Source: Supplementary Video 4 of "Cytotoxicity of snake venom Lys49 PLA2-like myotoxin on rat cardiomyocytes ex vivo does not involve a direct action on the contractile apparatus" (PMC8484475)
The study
The authors isolate single ventricular cardiomyocytes from adult male Lewis rats and test how Myotoxin II (Mt-II), a PLA2 homolog without enzymatic activity from the venom of Bothrops asper, acts on them. They use both intact cells and skinned cells (membranes removed).

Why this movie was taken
It shows a single intact cardiomyocyte at high magnification shortly after exposure to 50 µg/mL Mt-II in HEPES solution at 37 °C, without any myosin inhibitor. A companion movie uses the same conditions plus the myosin inhibitor AmBleb (50 µM). Bright-field microscopy, 40X, one panel, no dye or fluorescent marker; cells were plated on laminin-coated glass. Viable cells are described as rod-shaped, with clear edges and visible striations. The German text overlay gives creation date, channel, frame interval, elapsed time (t, in ms) and image size; parts are overprinted and hard to read, so the total real duration is uncertain. Scale bar labelled 200 pixels; no length in µm is given.

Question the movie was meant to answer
What, if anything, happens to the shape, length and visible structure of an intact cardiomyocyte after exposure to the toxin?

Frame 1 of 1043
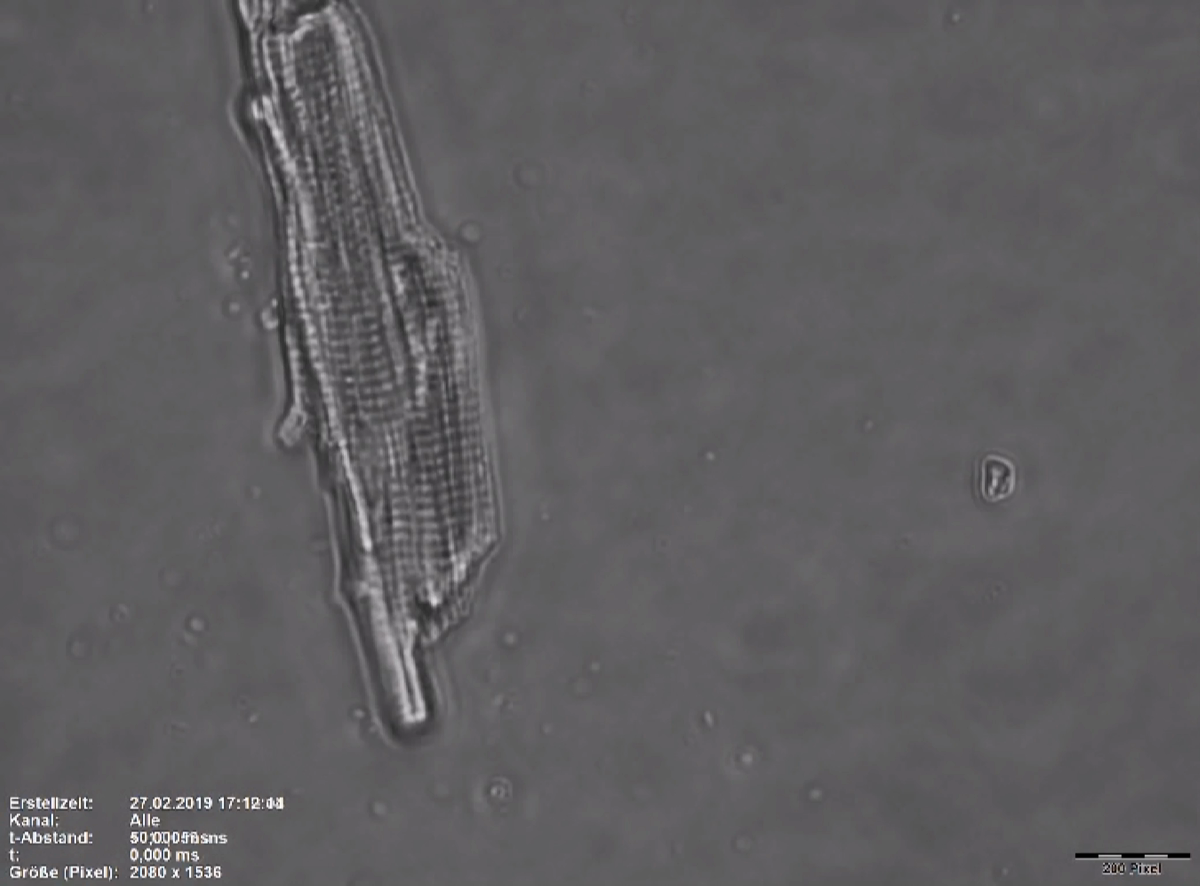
This ventricular cardiomyocyte is still holding its internal order: its myofibrils run lengthwise and their sarcomeres lie in register, giving regular cross-striations through the middle and lower body. The long shape and clear edges fit a viable, relaxed cell whose cytosolic calcium is probably low, although a single still cannot exclude slow changes already under way. The stepped lower end, with one narrow finger projecting beyond the rest, is probably where intercalated discs once joined it to neighbours before isolation. Its other end reaches the edge of the field, so total length cannot be read reliably.

In a healthy cardiomyocyte, the sarcolemma keeps calcium out and ATP in. Excitation admits a little calcium through L-type channels, which triggers release from the sarcoplasmic reticulum; calcium bound to troponin lets myosin pull on actin, and SERCA and the sodium-calcium exchanger then restore relaxation.

Mt-II cannot hydrolyse phospholipids, but in skeletal muscle Lys49 homologs are known to permeabilise the sarcolemma and let calcium flood in. The test is whether that happens here. With myosin uninhibited, a leak should show as shortening and loss of striations, and the AmBleb companion can separate crossbridge force from direct membrane damage. The toxin has recently been added, yet no gross contracture is evident.

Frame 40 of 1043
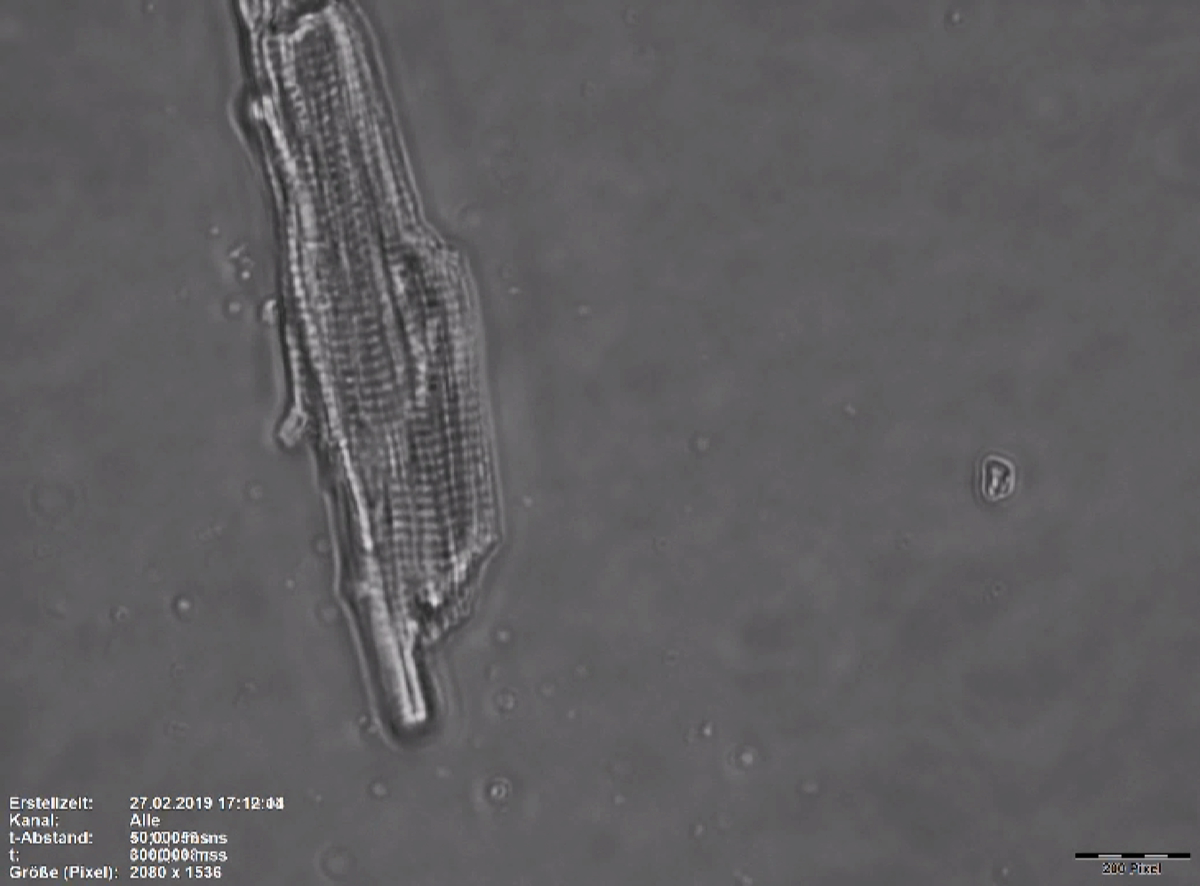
The cardiomyocyte stays mechanically quiet over this interval. Its free lower end, side steps and cross-striations hold their positions, with no twitch caught and no travelling band of shortened sarcomeres. Two clocks are overprinted. One reads about 300 ms, but the number beneath it advances roughly 1 s with each new image, so about 6 s have probably passed. At that pace a rat ventricular twitch at 37 °C could begin and end between two images, so only a sustained contraction can be ruled out.

Resting cytosolic calcium has therefore probably stayed below the level that activates many crossbridges, and there is still enough ATP to keep myosin from locking into rigor. That does not show an intact sarcolemma: Mt-II may already be bound, or a small calcium entry may be matched by SERCA and the sodium-calcium exchanger, neither of which bright-field can reveal. Only loose particles in the bath shift, while the cell stays put, which fits adhesion to the laminin.

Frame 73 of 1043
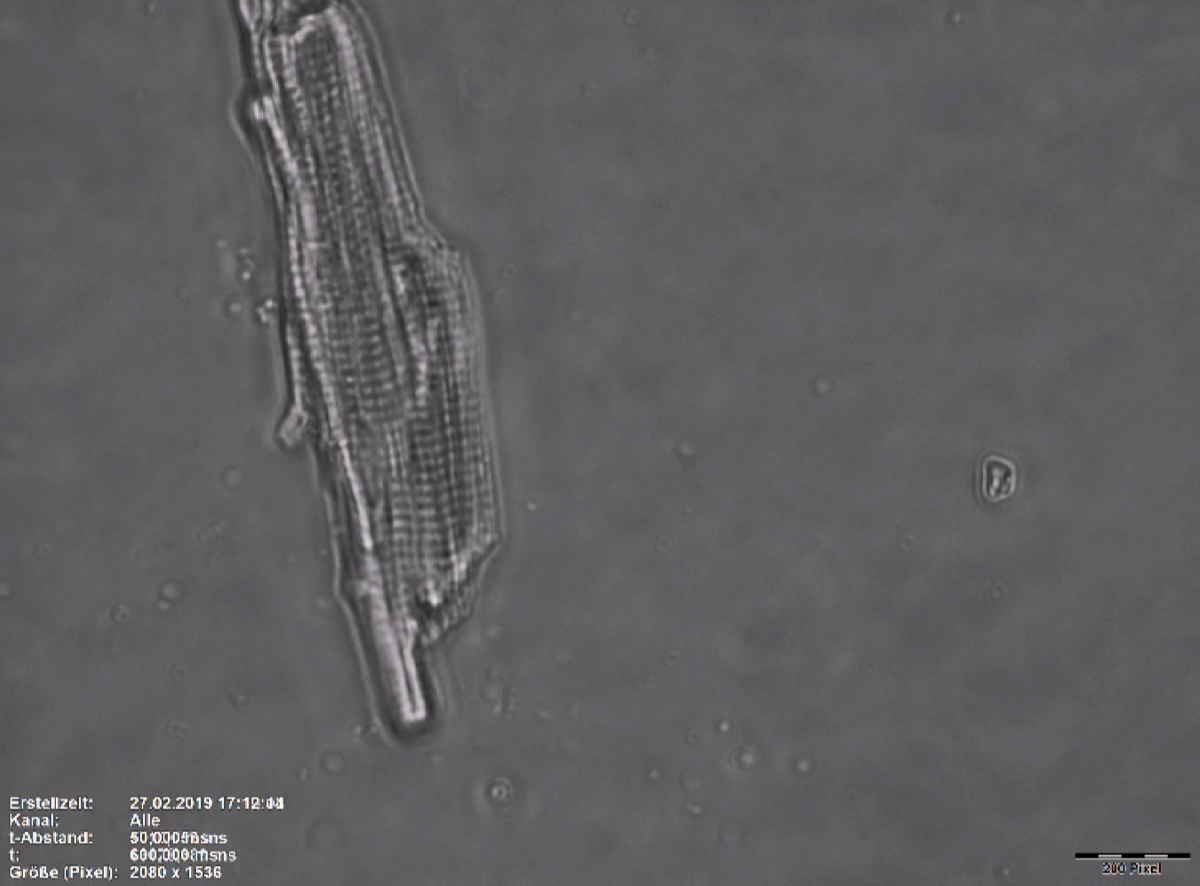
The cardiomyocyte probably makes two small, fully reversible contractions. Its striations and free end blur twice, then return with the same spacing and alignment, and the finger, stepped end and side spur finish where they began. The bath particle stays sharp each time, so the whole image has not lost focus. In mid-cell the cross-striations fade far more than the lengthwise lines, as expected if sarcomeres slide along the cell axis while the image is taken, although a slight lift of the free end would add to it.

The slower of the two clocks suggests about 6 s for this interval, with images about 1 s apart, so a twitch would show only as one smeared image. A calcium wave or a spontaneous release from the sarcoplasmic reticulum could cause it, and a leak through Mt-II lesions would favour both. It could equally come from a cell left irritable by isolation. Full recovery means calcium removal still works, and no bleb is obvious on the sarcolemma.

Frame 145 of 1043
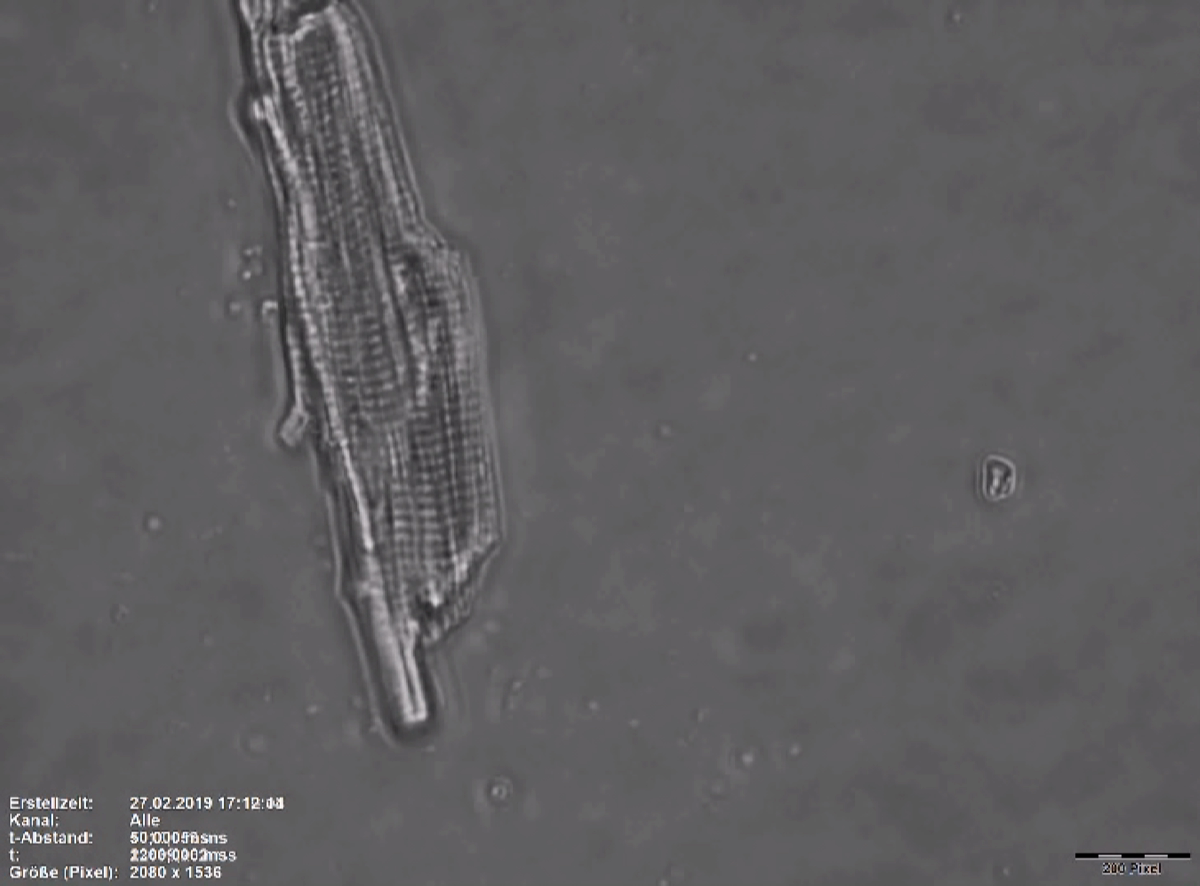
The cardiomyocyte is relaxed again and has not visibly changed. Its narrow finger, angled end and side spur keep their positions, and its sarcomeres stay in register with the same spacing. The cell has not widened either, so there is no sign of the swelling expected if sodium and water were pouring through a large membrane lesion.

The slower clock adds about 12 s, to roughly 24 s in all. No further episode of blurring is caught in that time beyond a slight, brief softening of the finger, so the cell is not firing repeated waves as a heavily overloaded myocyte would: in rat hearts permeabilised with saponin, myocytes fired calcium waves about twice a second (PMC9842683). A modest leak slowly filling the sarcoplasmic reticulum remains possible. Mt-II may still be binding, or calcium removal may be matching entry; the unchanged sarcomeres cannot tell these apart.

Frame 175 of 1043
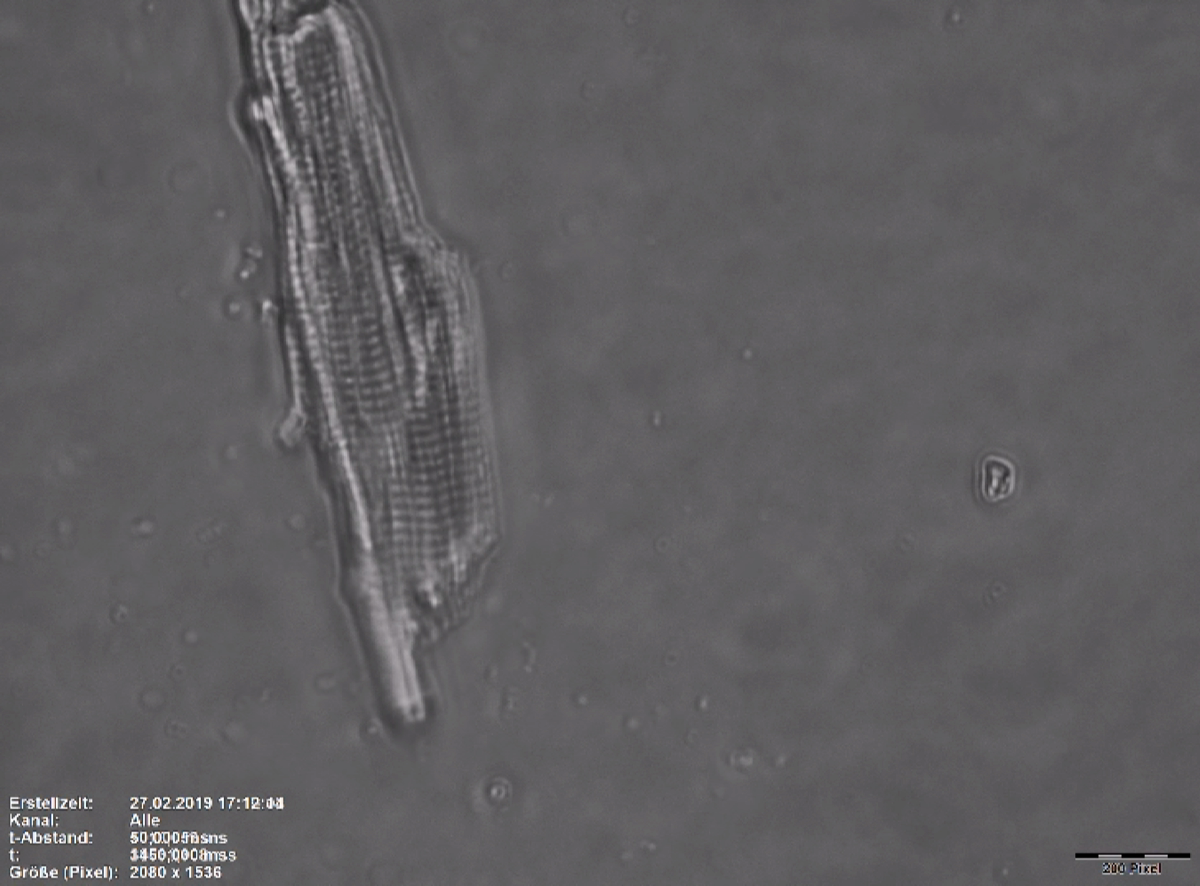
The cardiomyocyte again shows two blurring episodes, probably brief contractions. In the first its finger tip is drawn inward by about half a per cent of the visible length and the cross-striations smear, then everything returns; the second is just beginning as this interval ends. The bath particle stays sharp throughout, so focus is not the cause, and striations that return in exact register show that no myofibrillar order was lost.

The slower clock suggests about 5 s for this interval. Two episodes this close, after some 12 quiet seconds, suggest irregular spontaneous activation, with the sarcoplasmic reticulum releasing calcium and SERCA taking it back each time. Between episodes the resting length is unchanged, so diastolic calcium is probably still low and ATP sufficient for crossbridges to detach. No clear bleb or swelling is visible, so any Mt-II leak so far would be one the pumps and exchangers can offset.

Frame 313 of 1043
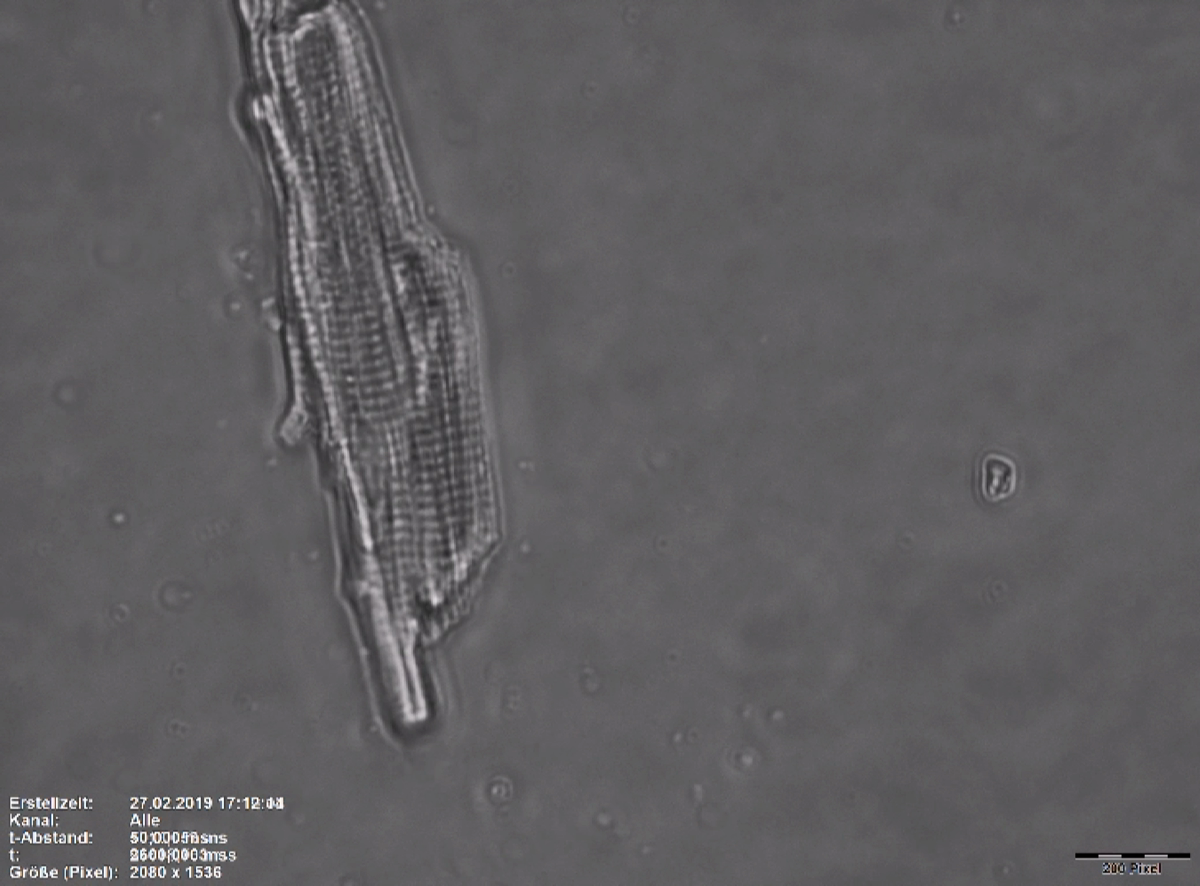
The cardiomyocyte returns to rest and then stays relaxed for most of this interval, with no net shortening or swelling. The blur present at the start clears early, and the striations and finger outline reappear in the same places. That recovery fits a brief contraction that relaxed completely, not lost myofibrillar order.

The slower clock suggests about 23 s, the longest quiet stretch so far. Sustained crossbridge activation is therefore absent and diastolic calcium is probably still below the contractile threshold, although a twitch falling between images about 1 s apart would be missed. Rigor from ATP loss would normally shorten an unloaded myocyte, so the steady length also argues against severe energy depletion. If Mt-II has begun to permeabilise the sarcolemma, the leak is still too small to overwhelm calcium removal, and it is not driving regular waves.

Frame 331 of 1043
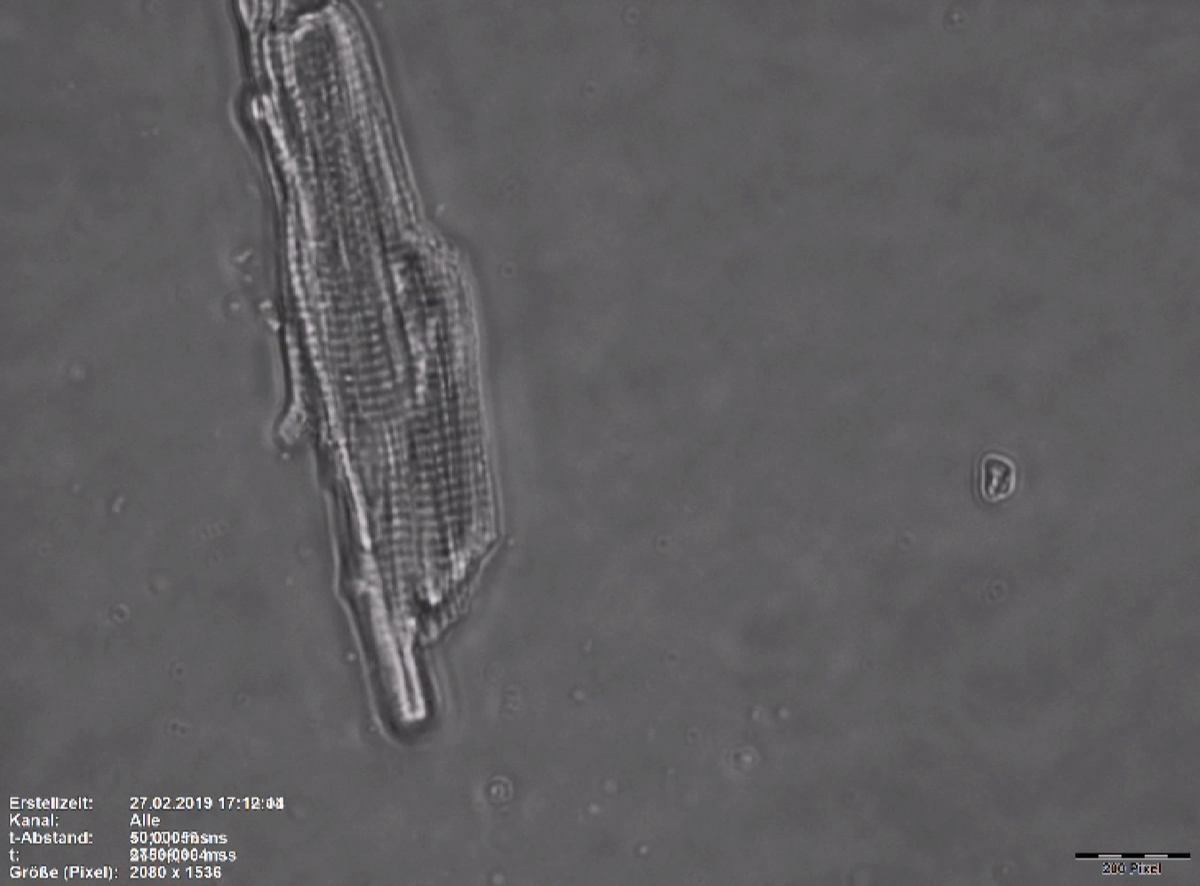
The cardiomyocyte probably contracts slightly once more and relaxes. In a single image the free end and its striations blur, then sharpen again with the ends no closer together and the sarcomeres in the same register. The bath particle stays sharp meanwhile, so this belongs to the cell: either its sarcomeres shortened a little while the image was taken, or its free end lifted briefly, or both.

The slower clock suggests about 3 s here, with images about 1 s apart, so a whole twitch can fit inside one smeared image. Myofibrils that had truly lost register would be unlikely to realign so exactly, so this is not evidence of structural damage. It is the first episode caught after some 20 quiet seconds, so the activity is sporadic. A calcium store being slowly overfilled through Mt-II lesions could release in this way, but spontaneous release in an untreated cell could look the same.

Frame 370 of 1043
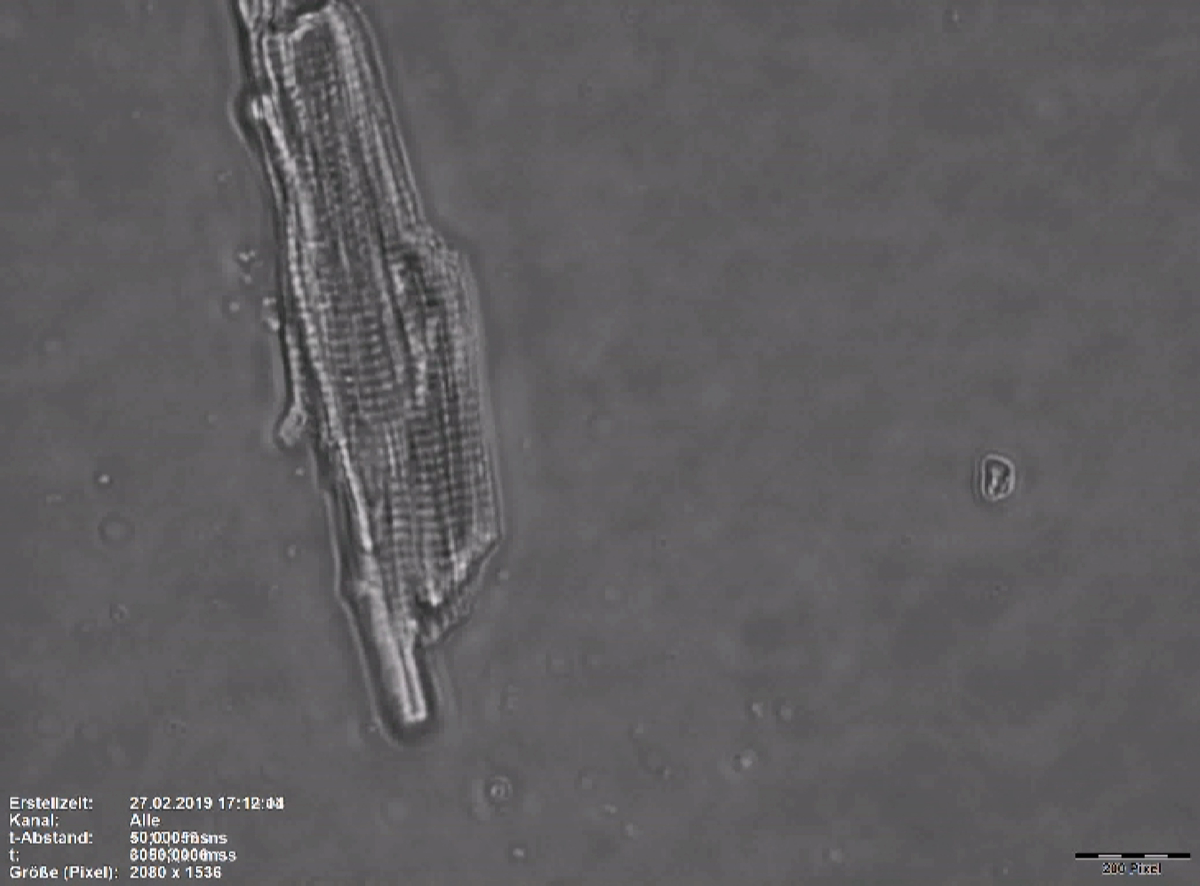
The cardiomyocyte stays relaxed, with no visible change in contractile state: its finger tip, angled end and side spur hold their positions, and its sarcomeres keep their spacing and register. The slower clock suggests about 6 s, sampled about once a second, so a brief rat ventricular twitch could be missed between images.

This quiet is weak evidence about the toxin on its own, because healthy ventricular myocytes have no pacemaker and normally rest unless stimulated. It does argue against continuous firing of action potentials, as a leak that held the sarcolemma near threshold might cause. A smaller leak, still offset by ion pumps and exchangers, remains possible. Only small particles in the bath move, and each small contraction so far has ended with the cell back in place, so laminin or the cell's own stiffness probably restores its position.

